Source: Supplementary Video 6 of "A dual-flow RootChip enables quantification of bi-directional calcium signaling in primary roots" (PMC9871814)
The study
The authors grow Arabidopsis primary roots in a microfluidic channel with inlets at both ends, so that a solution can be applied first at the differentiation zone (shoot side) or at the tip, on both sides of the root or only one. They film calcium during salt (NaCl) or drought-like (polyethylene glycol, PEG) osmotic stress.

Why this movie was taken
It is the one-sided PEG test at the differentiation zone. A 9-day-old root expressing G-CaMP3 (green, brighter when cytosolic calcium rises) gets 20% PEG along one side and control medium along the other. The video caption puts PEG in inlet A (base) and control in inlet B (top); the main figures state the reverse, so the treated side is uncertain. Single panel, epifluorescence, 5x lens. The printed clock runs from 0 to about 2 min 59 s; the 95 frames average about 1.9 s apart. The printed scale bar is 200 µm (the caption says 290 µm).

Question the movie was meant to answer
Does calcium change in the root after one-sided PEG at the differentiation zone, and if so when, where and in which direction?

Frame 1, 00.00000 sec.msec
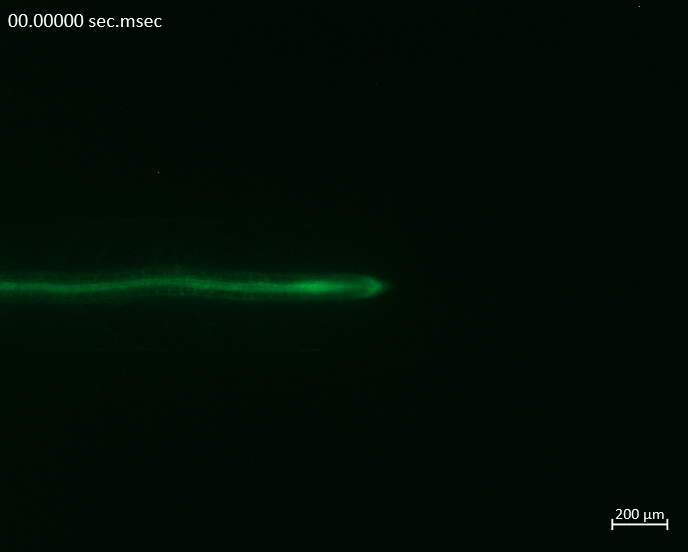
An Arabidopsis primary root lies in the channel, its differentiation zone toward the shoot and its meristem and root cap at the free tip. Epidermis and cortex take up water and ions and surround the stele, which carries them shootward. Root cells normally keep cytosolic calcium very low by pumping it into the wall, vacuole and ER, so opening channels lets calcium rush in. PEG draws water out, lowering turgor and straining membrane and wall. In other work, hyperosmotic shock opens calcium channels such as OSCA1 within seconds. The experiment asks whether dehydrating one flank starts such a signal, and whether it stays there, crosses to the other flank or travels along the root.

The root now appears to be at rest, with no distinct bright front and no obvious difference between flanks. G-CaMP3 is strongest in the stele and near the meristem, probably because small, cytoplasm-rich cells in thick tissue hold more reporter; with a single-wavelength sensor, this pattern alone does not show higher calcium. Mature outer cells appear as dim, box-like outlines, consistent with large vacuoles pressing the cytoplasm into a thin rim. One frame cannot tell whether PEG has arrived, so this serves as the baseline.

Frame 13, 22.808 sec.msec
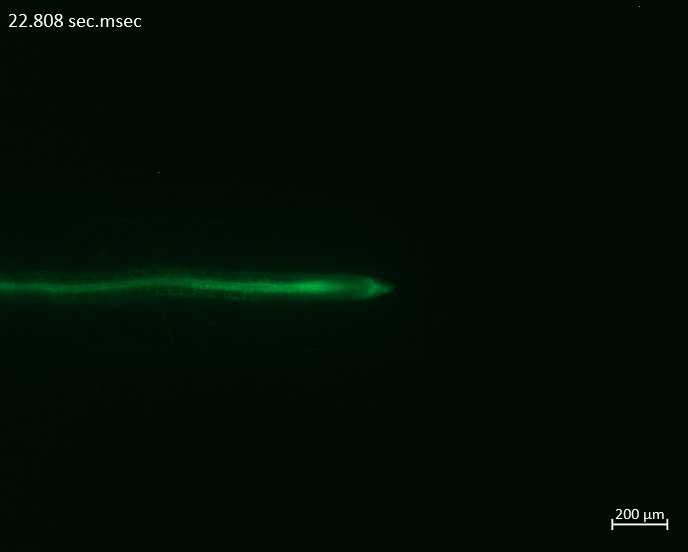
Individual root hairs, the outgrowths of epidermal cells that meet the solution most directly, give the first local sign of a response. On the concave flank of the root's gentle bend, a single hair begins to brighten at about 15 s, first near the root and then outward until its whole length shows by 23 s, while neighbouring hairs stay dim. A hair on the opposite flank also starts to show by 23 s. A rise in calcium within these hairs is plausible, although a hair bending into focus in the flow could look similar.

Calcium probably also rises modestly in the young elongating region. G-CaMP3 in its stele climbs by nearly 30% over these 23 s, with a smaller rise in the meristem, and both flanks share it. Falling turgor could open channels there, but so could the disturbance of the flow: in another study, control medium alone raised calcium in root surface cells, probably through touch or a dilution shock (PMC7503278).

The cap's pointed end stands out from about 11 s, reaching about 20 µm farther. A root grows only a micrometre or two in this time, so existing cap cells are becoming visible, perhaps through a slight tilt. The box-like outer cells show no difference between flanks yet.

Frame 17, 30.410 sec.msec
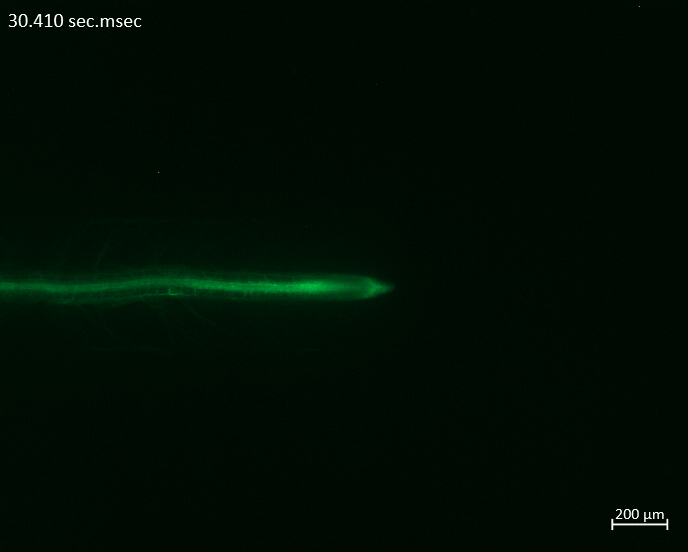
The bodies of outer cells in the differentiation zone now begin a local calcium rise, following the first root hairs. From about 28 s, one or two box-like cells on the concave flank of the bend brighten along their cytoplasmic rim, close to the hair that responded earlier. By 30 s, G-CaMP3 also outlines the outermost layer of that flank in the older part toward the shoot. The stele near the meristem and the cap hardly change, so a whole-root focus shift explains this less well, though a local tilt could contribute.

If PEG has arrived here, falling turgor probably opens calcium channels in the first cells it dehydrates. Shrinkage could also thicken the rim and concentrate the reporter without any calcium entry.

The hairs behave differently from the cell bodies. A second hair on the concave flank has joined and the first is already fading, but a hair on the opposite flank brightens as well. The stronger response of cell bodies on one flank therefore suggests one-sided exposure but cannot prove it, and the treated side is uncertain. No wave yet travels toward the tip.

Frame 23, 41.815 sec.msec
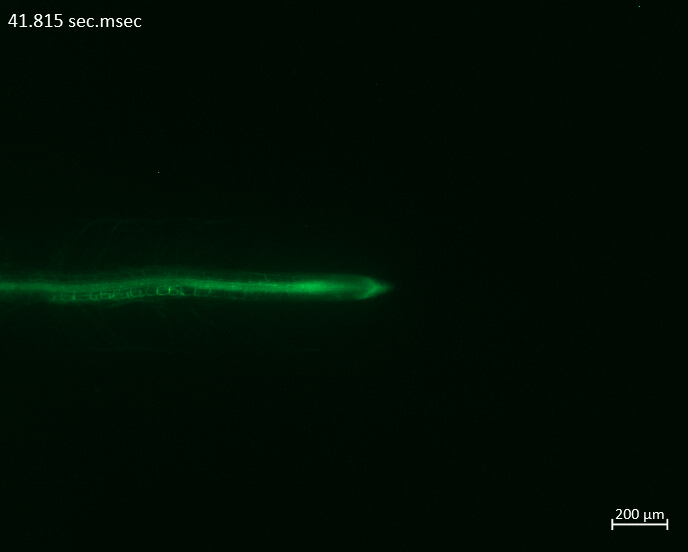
The calcium rise on the concave flank is now spreading through a row of outer cells in the differentiation zone, which strengthens the case for a one-sided response. The first pair of cells brightens further by about 36 s and stays bright. A second group shootward of them then becomes outlined, the gap between the groups fills in, and by 42 s a few cells tipward of the pair join, making a patchy row about 0.6 mm long by the printed scale bar.

Because the cells switch on from separate places, they are not following a single front. Probably each cell opens its channels as its own water loss passes a threshold, though neighbours may also pass on calcium, ROS or pressure changes.

The opposite flank stays much dimmer, and the meristem and cap hardly change, so the response has neither clearly crossed the stele nor reached the tip. Cell shrinkage or local tilt could still add to the rim signal, but neither readily explains this cell-by-cell, sustained recruitment.

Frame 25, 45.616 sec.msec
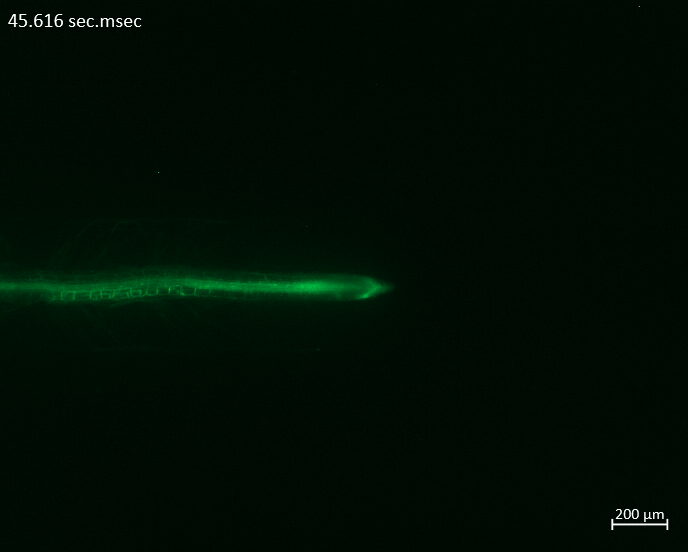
The calcium response in the differentiation zone is now moving inward, from the outermost layer of the responding flank into the layer beneath it. Between 42 and 45.6 s, the root-surface side of the shootward row dims slightly while box-like cells one layer deeper, probably cortex, gain bright, complete outlines. This order suggests that calcium, ROS or water loss passes from epidermis to cortex. A focus change alone would not readily dim and brighten adjacent layers on one flank only. The first pair, at the tipward end, begins to fade, perhaps because pumps are starting to outpace entry there.

The root cap also joins, on the same flank. G-CaMP3 picks out the cap's edge on that side but not on the other, an asymmetry that fits one-sided exposure better than a whole-tip focus change, although a slight roll of the tip remains possible.

Between row and cap, about 0.5 mm of the flank shows no passing front. PEG flowing along this side probably triggers the cap directly, though a signal through dimmer or deeper cells could be missed. The opposite flank's cell bodies still show no comparable rise.

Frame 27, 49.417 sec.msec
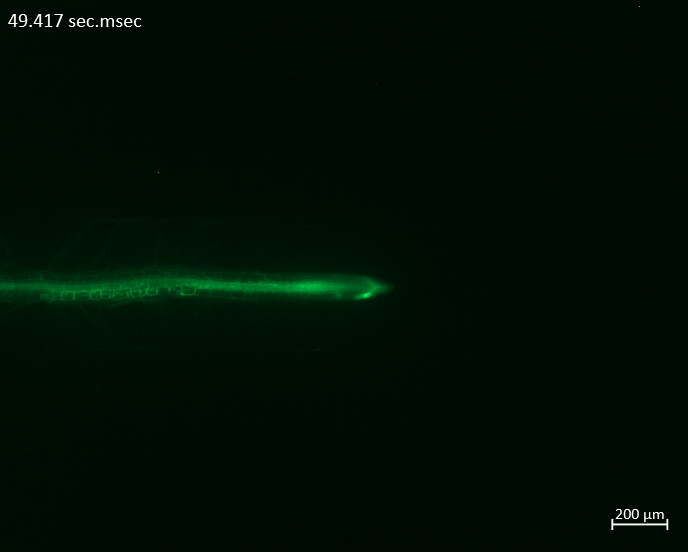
The root cap's calcium response is now intensifying and staying on one side. Over about 4 s, G-CaMP3 climbs steadily in a small patch of outer cap cells on the responding flank, until it is among the brightest spots in the root, while the opposite cap edge changes little. The neighbouring meristem and stele hold nearly steady, so a general focus change is unlikely. Cap cells are small and rich in cytoplasm, so a rise here would look stronger than in the thin rims of vacuolated cells. A fainter spot appears about 100 µm shootward on the same flank, probably in the lateral root cap or epidermis. It could be early spread from the cap or another cell responding directly to PEG.

In the differentiation zone the first pair of cells keeps fading, which fits pumps restoring low calcium there, while its neighbours on both sides become brighter. Activity therefore passes outward from the first site, as spread between neighbours or as later recruitment of cells that dry more slowly. In the shootward row the outermost layer dims further while the deeper layer stays bright, continuing the inward shift. The gap between row and cap still shows no travelling front.

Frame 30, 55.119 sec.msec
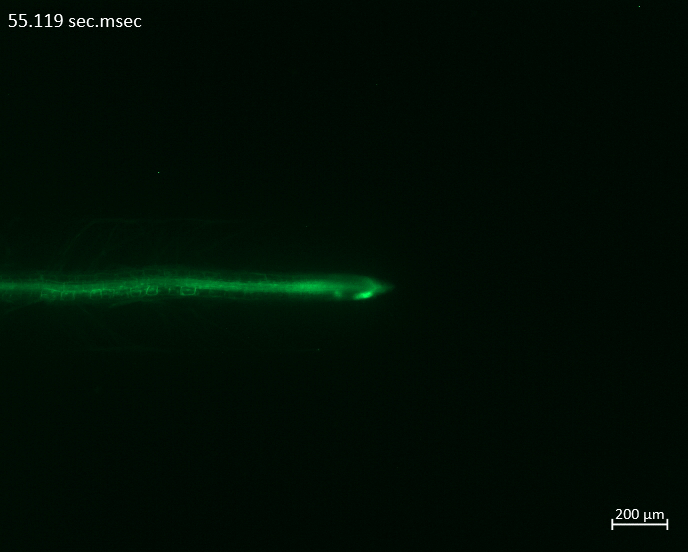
The two responding regions now change in opposite ways: calcium keeps climbing in the root cap while the outer layers of the differentiation zone pass their peak. On the responding flank, G-CaMP3 strengthens steadily over about 6 s in the cap patch, which also lengthens slightly along the cap edge. The spot about 100 µm shootward becomes clearer too, but the tissue between them stays darker, so these still look like separate sites.

In the differentiation zone the epidermis and cortex of the responding flank dim, while a thin band at the edge of the stele peaks, probably endodermis or pericycle. The response has thus crossed roughly 35 µm of tissue, from surface to stele edge, in about 10 to 15 s, or 2 to 3.5 µm/s by the printed scale bar. Cell-to-cell signalling or water loss advancing inward could both do this. Each layer fades after its turn, presumably as pumps clear the calcium. The cell just tipward of the first pair is a late recruit and reaches its brightest only now.

The meristem and young stele hold nearly steady, and the cell bodies of the opposite flank show no comparable rise.

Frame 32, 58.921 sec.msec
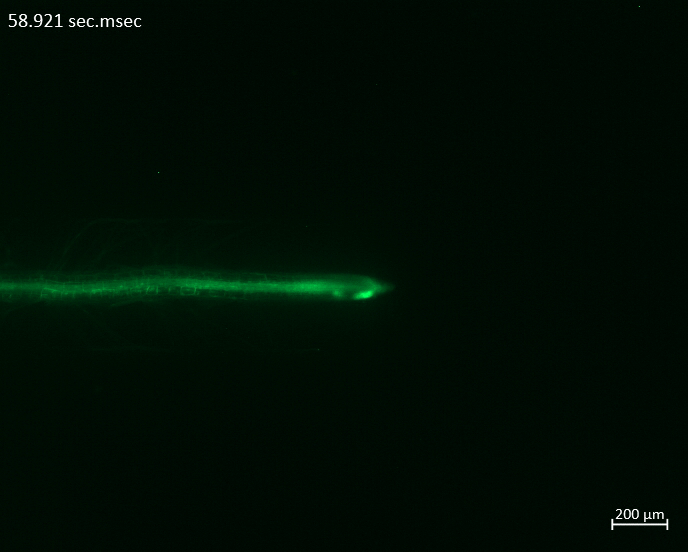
Calcium in the root cap is still rising and now seems to involve more tissue, while the first-responding outer cells of the differentiation zone continue to quieten. Over about 4 s the cap patch on the responding flank thickens from a narrow streak into a broader spot, probably as neighbouring or deeper cap cells join, although blur from a brighter source would also widen it. The spot about 100 µm shootward persists and looks slightly fuller, but darker tissue still separates the two, so spread between them is not shown.

The box-like cells that responded early lose contrast, which fits calcium pumps gradually outpacing entry. A few cells just tipward of them become faintly outlined, possibly late recruits on the same flank. This change is small, and some outlines on the opposite flank are also visible there, so a slight focus shift may contribute.

The meristem and stele stay nearly steady, and no front crosses the root.

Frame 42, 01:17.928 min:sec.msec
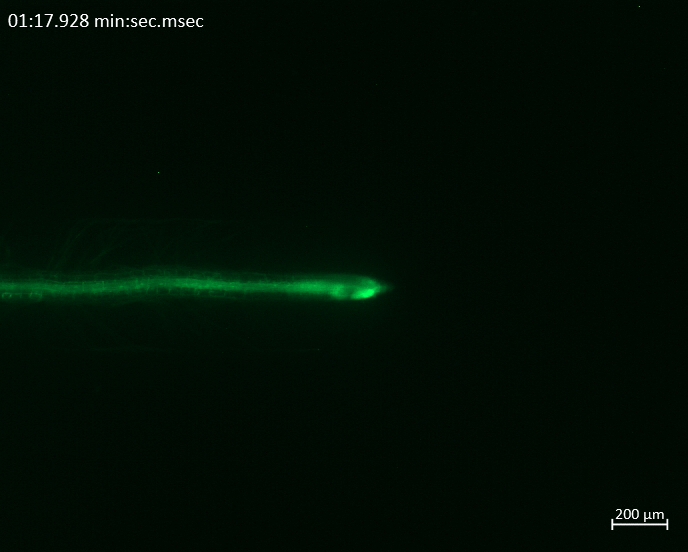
The calcium response at the tip is now spreading from separate spots into a connected region of the root cap and adjoining outer tissue, while most early responders in the differentiation zone have quietened. Over about 19 s, the spot roughly 100 µm shootward of the cap patch widens and the darker tissue between them partly fills in. Both spots also extend inward from the flank toward the midline. Local spread through neighbouring cells now looks more likely than before, although PEG reaching more cells, or blur from bright ones, could produce the same pattern.

In the differentiation zone, the box-like outlines fade, which fits calcium pumps restoring low levels, but softer focus probably contributes because root hairs also change in appearance. Far shootward on the same flank, a few rounded outer cells become outlined. They may be late responders or protoplasts shrinking from their walls; this magnification cannot separate the two.

The stele of the young elongating region, which brightened early in the movie, loses about 10% of its signal while the meristem beside it changes much less. Its early rise is probably subsiding. The far flank's cell bodies show no comparable rise, and no front links the older root to the tip.

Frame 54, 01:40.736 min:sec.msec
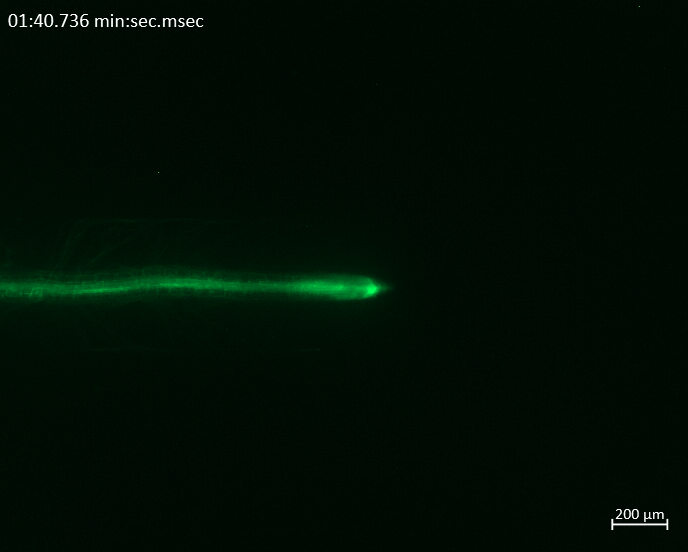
The calcium response now reaches the stele of the differentiation zone, while the tip's rise moves inward from the flank. From about 1:29, G-CaMP3 sharpens along the inner strand at the root's bend. A second thin streak then strengthens just shootward, slightly toward the responding flank, and is clearest at 1:40. Its narrow, continuous form fits elongated vascular or pericycle cells rather than box-like outer cells. The earlier inward signal had faded at the stele's edge before this began, so this is a second, slower phase: a delayed signal entering the stele, or slow water loss from it. A change of focus toward the root's centre could also contribute.

At the tip, the flank patch and the spot shootward of it dim while the cap apex and the inner tissue of the distal meristem brighten. Cells deeper in the tip thus seem to take their turn after the outer ones, which are recovering.

The young elongating stele between these regions keeps dimming and is now slightly below its starting brightness. The far flank's outer cells show no comparable rise, and no front links the older stele to the tip.

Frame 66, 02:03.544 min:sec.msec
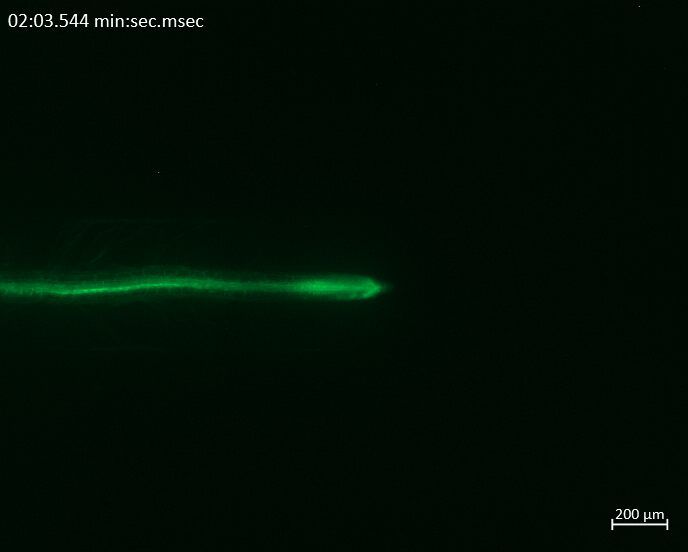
Calcium activity is now strongest in the stele of the differentiation zone, while the root cap returns toward rest. Over about 23 s, the two separate G-CaMP3 streaks strengthen and join into a nearly continuous strand about 0.5 mm long, brightest in its shootward part. The tipward streak, at the bend, levels off at about 1:56, while the shootward streak is still climbing steeply, so the strongest activity shifts shootward even though each streak brightened in place. Vascular or pericycle cells may be passing calcium, ROS or pressure changes along the strand, or each stretch may be losing water on its own schedule. A focus change could sharpen the strand but would less easily make one part level off before another.

The bright spot at the cap apex fades, mostly after 1:52, and is almost gone by 2:03, leaving thin outlines along the cap edges. Pumps have probably cleared most of the calcium there. The meristem stays nearly steady, so the cap's decline is local.

The young elongating stele has fallen to a little over 10% below its starting level. Lower calcium is possible there, but so is a local loss of focus. No signal visibly links tip and stele.

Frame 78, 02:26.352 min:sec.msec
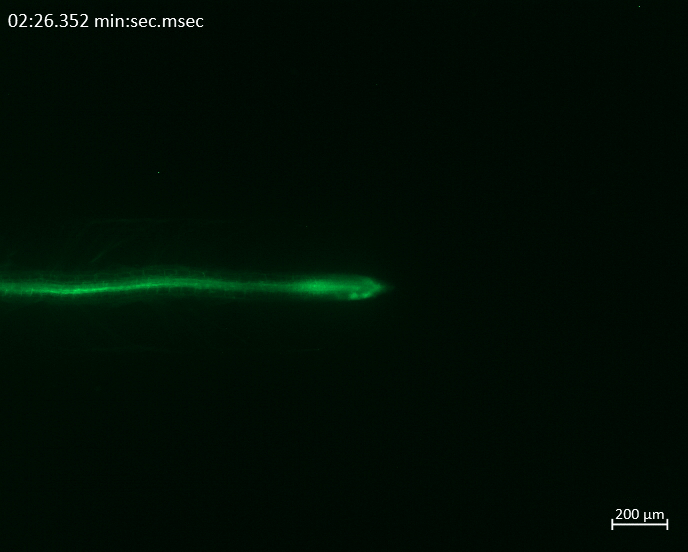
The root cap's outer flank now starts a second, more local calcium rise, so its return toward rest was only a pause. From about 2:11, G-CaMP3 brightens in two compact spots about 40 µm apart, just behind the apex on the flank that responded earlier. They strengthen gradually and stay distinct through 2:26, suggesting individual outer or lateral root cap cells. Continuing water loss may reopen their channels, or the cells may be oscillating between entry and pumping, but neither can be told from this. Between the spots and the opposite cap edge, the inner cap and distal meristem dim, as their earlier rise subsides.

In the stele of the differentiation zone, the strongest activity keeps moving shootward. The bend end of the strand loses about 10% while the older, shootward end gains about 15%, so calcium seems to fall at one end as it still rises at the other. A signal relayed along vascular or pericycle cells would do this; so would slower dehydration of older tissue. Since the total signal across the root shifts in the same order, a change of focus alone explains it less well. No front links the strand to the tip.

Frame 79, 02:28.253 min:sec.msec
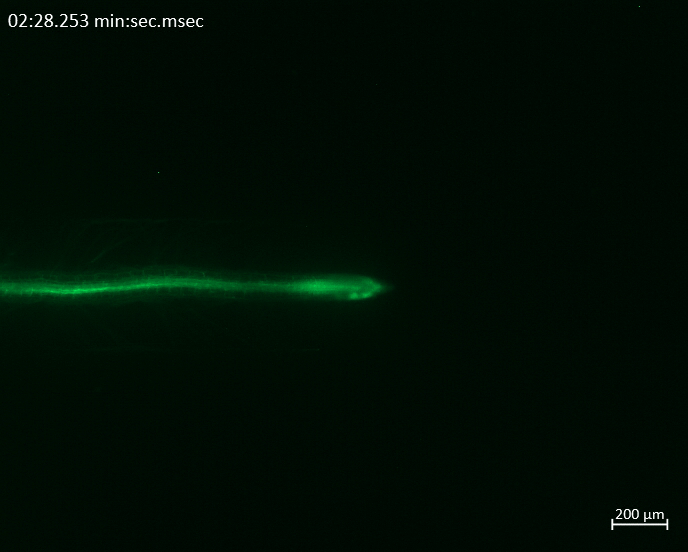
The root holds its late calcium pattern over these 2 s, with no clear new rise, recovery or travelling front. In the stele of the differentiation zone, G-CaMP3 keeps almost the same strength and extent, still brightest in its shootward part. The shootward shift described in my last note is too slow to show in one frame, so these 2 s neither support nor weaken it.

The two spots on the responding flank of the cap also persist without joining or spreading, so this second rise stays confined to a few outer cells.

Thin box-like outlines of outer cells are visible on the opposite flank at the bend, but they are dim and were already there in the previous frame. They do not show calcium crossing the root.

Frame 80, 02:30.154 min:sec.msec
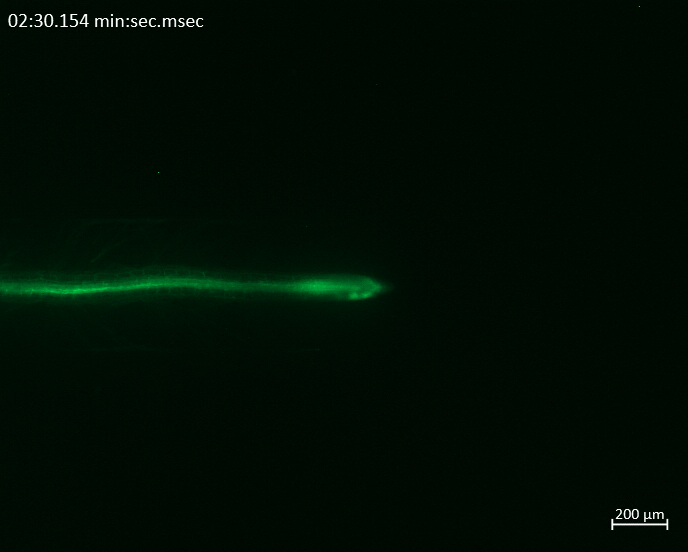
The root stays in its late calcium pattern over these 2 s, with no clear new rise, recovery or front. The two spots on the responding flank of the cap remain distinct, so their second rise lasts well beyond frame-to-frame flicker and remains local. Entry probably still keeps pace with pumping in those few cells.

In the differentiation zone, the stele's strand keeps its extent. It looks slightly softer, but the whole field, including the empty channel, dims by about 4% in this frame, so this is a change of illumination and not calcium leaving the stele. Box-like outlines of outer cells are visible on both flanks of the bend without growing stronger, so they do not show that the response has crossed the root.

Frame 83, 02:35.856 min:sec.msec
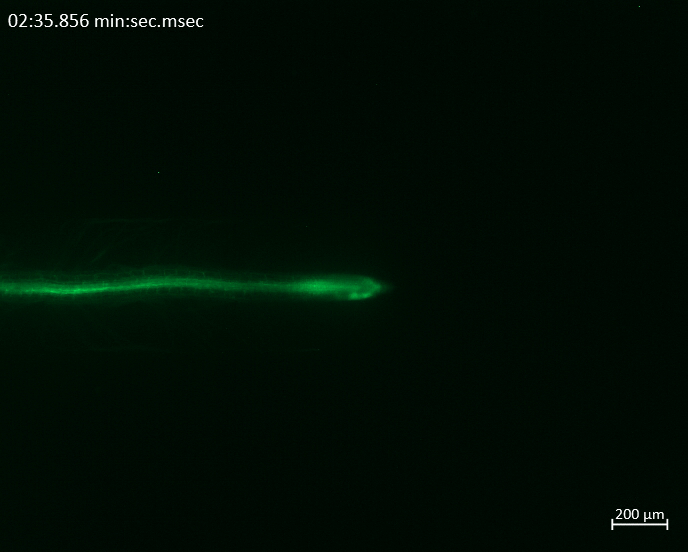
The root keeps its late calcium pattern for nearly 6 s more, with no new cell clearly joining. G-CaMP3 stays strongest in the shootward part of the differentiation-zone stele, where entry and removal seem close to balance. Toward the bend, the strand dims slightly, by a few percent, so the slow fall there continues while the older end holds. Lasting shrinkage that concentrates the reporter could also help hold the shootward signal.

The two spots on the responding flank of the cap also persist without spreading to neighbouring cap cells or the meristem. Their second rise therefore seems to have levelled off while remaining local.

Box-like outer cells remain faintly outlined on both flanks of the bend but do not brighten progressively, which still argues against a calcium wave crossing the root. The tissue between stele and tip shows no front.

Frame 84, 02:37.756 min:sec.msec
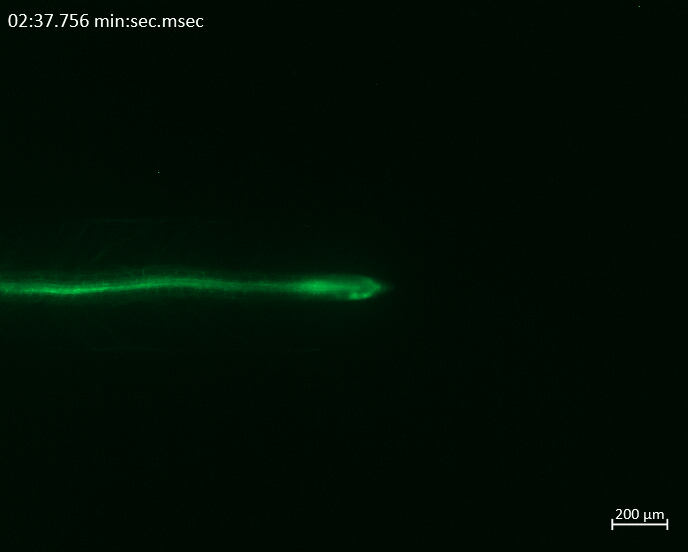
The root shows no clear change over these 2 s, so its late calcium pattern continues. G-CaMP3 keeps the same strength and extent along the differentiation-zone stele, and the nearby outer cells on both flanks remain only thinly outlined. The response is therefore still confined mainly to the inner tissue, with no sign of calcium moving outward or across the root.

On the responding flank of the cap, the paired spots stay bright. The boundary between them looks slightly less distinct, but the difference is no larger than frame-to-frame variation, so it does not show calcium passing between those cells. Their persistence beside a steady, darker inner cap suggests that these few outer cells are still admitting calcium about as fast as they remove it, although reporter concentrated by shrinkage could also hold the signal up. The meristem is steady, and no front links the tip to the older stele.

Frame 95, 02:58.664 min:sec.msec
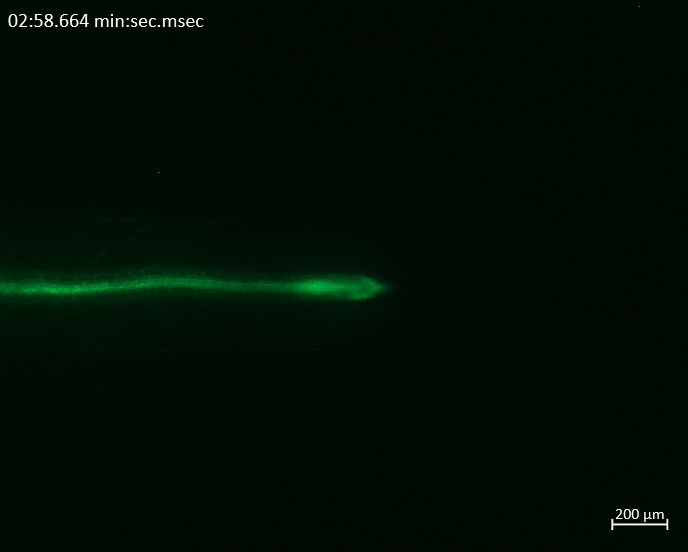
The root cap's second calcium rise is now subsiding. Over about 21 s, G-CaMP3 gradually dims by roughly a quarter in the two spots on the responding flank until they form a weak edge, while the neighbouring meristem holds steady. Pumps have probably regained the lead in those cells, as after the first rise.

The differentiation-zone stele also declines, but not evenly. Its middle and bend parts lose about 10%, while its far shootward end holds, so activity continues to retreat toward the shoot. Outer-cell outlines change little on either flank.

By the end, the movie supports staggered rises: root hairs from about 15 s, outer cells of one flank from about 28 s and then inward to the stele's edge by about 55 s, the same flank of the cap from about 45 s, and the older stele after 1:29 with its peak moving shootward. No front links the outer-cell row to the cap, and only hairs clearly respond on the opposite flank. In the study's separate control movie, a root in medium alone shows no comparable burst, which supports a real response here, but without a confirmed PEG side this movie cannot prove that PEG caused it.

